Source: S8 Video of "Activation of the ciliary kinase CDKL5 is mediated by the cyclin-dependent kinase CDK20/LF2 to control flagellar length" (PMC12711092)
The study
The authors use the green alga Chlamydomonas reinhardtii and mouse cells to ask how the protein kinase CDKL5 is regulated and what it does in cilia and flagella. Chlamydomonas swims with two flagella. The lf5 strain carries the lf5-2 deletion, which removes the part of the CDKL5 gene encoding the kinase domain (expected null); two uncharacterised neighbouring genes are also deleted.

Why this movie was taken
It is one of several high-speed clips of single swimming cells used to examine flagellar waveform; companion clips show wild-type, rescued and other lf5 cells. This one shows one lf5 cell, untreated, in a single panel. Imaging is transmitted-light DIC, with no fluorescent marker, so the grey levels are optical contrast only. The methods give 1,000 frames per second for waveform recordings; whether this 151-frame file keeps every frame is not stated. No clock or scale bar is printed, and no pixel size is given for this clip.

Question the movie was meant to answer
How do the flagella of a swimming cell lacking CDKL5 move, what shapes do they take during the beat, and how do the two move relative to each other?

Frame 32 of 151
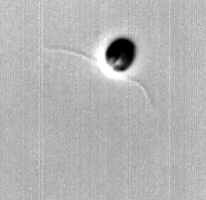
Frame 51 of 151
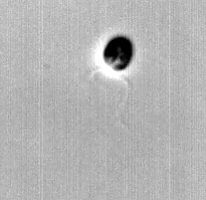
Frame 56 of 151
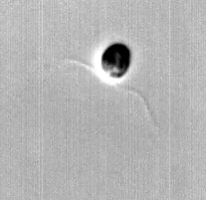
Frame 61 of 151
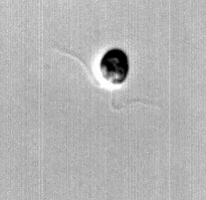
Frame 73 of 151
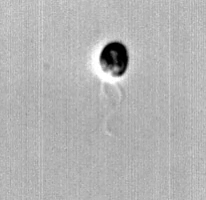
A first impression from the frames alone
The flagellum that starts recovery first is the one whose distal part is behind in the power stroke. The notes describe a simple lag in recovery onset, but the order appears to differ along the flagellum. At frames 31-32 and 56 the partner is already nearly straight and swept to the side or rear. The leading flagellum still has a shoulder with its distal part pointing forward, and frames 78-82 and 103 show the same shape. Yet by frames 61, 86 and 108 this same flagellum has the new basal recovery bend first. Its base therefore seems ahead while its tip is behind, which one phase offset cannot give. Inference: the two axonemes have different base-to-tip phase gradients, or different static curvature, rather than a pure delay. The notes mention the curvature difference and the lag separately but do not connect them.

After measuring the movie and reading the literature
Uneven timing between two algal flagella within strokes
In one of five beats of this mutant alga the flagellum that folds first at its base clearly has the lagging tip, but other beats differ and the pictures cannot show that the two flagella carry bends differently.

A Chlamydomonas flagellum pulls back nearly straight in the power stroke, then starts recovery with a bend at the base that travels to the tip. The first reader proposed that in this lf5 cell the flagellum that begins recovery first has its tip behind, so the two axonemes carry bends differently.

The test that would decide this, both flagella in focus over several beats with body axis and tilt known, cannot be run: the partner leaves focus after the third beat. What remains is one cell and five beats.

I removed the cell's yaw, traced both flagella in the two best beats and compared tangent angles. In beat A (frames 29-41) the description holds: the right flagellum is 10-18 deg ahead near the base in frames 29-32, up to 38 deg behind further out, and turns into recovery first. Tracing jitter does not remove this, but a 10 deg change of body axis removes the distal inversion. Beat B is mixed: the right flagellum is ahead at frames 52-54, then behind distally at 56-58. At frame 56 the 'straight' partner is only partly visible. In the next two beats the partner is the hooked one at the start of the power stroke; in the first beat there is no clear order. So the inversion is clear in 1 of 5 beats.

A single lag is not excluded. One lag plus one constant angle cuts the misfit from 22 to 15.5 deg and from 31 to 16 deg, close to what 1-px tracing error gives. Axis error or tilt would supply such an angle. The by-eye recovery lead also grows from about 0-1 to 4 frames, suggesting drifting phase.

Two results go the other way. Separate lags for base and tip fit slightly better in both traced beats. In another lf5 cell (S5) the leader's advantage shrinks from about 51 deg near the base to 23 deg further out, without inverting at the best axis; one wild-type beat shows no consistent effect. A real difference in bend propagation is therefore possible, untested and not attributable to CDKL5. S7 showed no inversion by eye; S4 and S6 could not be judged.

The paper reports lf5 asynchrony, larger bends and, for this movie, nesting that perturbs waveform; Fig 2F traces one flagellum per cell. Nearest is Wan 2014: in wild type the inter-flagellar lag varies within the beat, largest around recovery. Here it is larger, in one mutant cell.

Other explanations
1. Different base-to-tip phase gradients (first reader), ~20%. For: proximal lead exceeds distal in both traced beats, and S5 narrows the same way. Against: gain of only ~3 deg rms, within the jitter floor; one lag with an offset per zone does nearly as well (13.4, 14.6 deg); tip order changes between A and B.
2. Different static bend or curvature, ~15%. For: an offset of +24 to +40 deg is wanted in both beats. Against: a constant angle is also what a wrong axis or tilted beat planes give.
3. Nesting/contact (authors' reading of this movie), ~5% as sole cause. For: loops come together at f67-73 and f91-98. Against: in A the preceding recovery loops (f18-26) look separate.
4. Projection alone, ~10%. An in-plane stretch up to 1.75x on both flagella cuts A's one-lag residual from 13.3 to 7.4 deg, but the search is over-flexible and sits at its limit.
5. Tracing noise: rejected for the base-tip lag difference in A and B (60 of 60 jitter runs each); not rejected for the choice between fitted models.

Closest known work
PMC3973360 (Wan 2014, opened), nearest: in wild type the cis-trans phase difference varies within each beat, synchrony is best in the power stroke and worst at the transition to recovery, and cis starts recovery fractionally ahead. Same: one flagellum first into recovery, lag concentrated there. Differs: wild type, pipette-held, one angle per flagellum, small lag (~5% of a period against roughly 10-17% here). Left as new: only a larger, changing lag in one lf5 cell, plus an untested base-to-tip difference.
PMC11098555 (opened in passages): cis/trans differ in frequency, waveform and noise; no tip-versus-base order in the passages read.
PMC4924999 (opened in passages): static mode and phase along arc length in isolated axonemes; no two-flagellum comparison.
PMC7616080, PMC7616081 (search abstracts only).

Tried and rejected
View_frames at gain 1.5 saturated; local-contrast filtering used instead. No spliced or repeated frames suggested, frame differences 2.4-3.7. Tilt grid search over-flexible. Free offsets per zone in beat B ill-determined. My earlier by-eye statement that S5's leader leads equally along its length was wrong: tracing shows the lead narrowing. Beats C-E could not be traced. Cis/trans identity not resolvable.

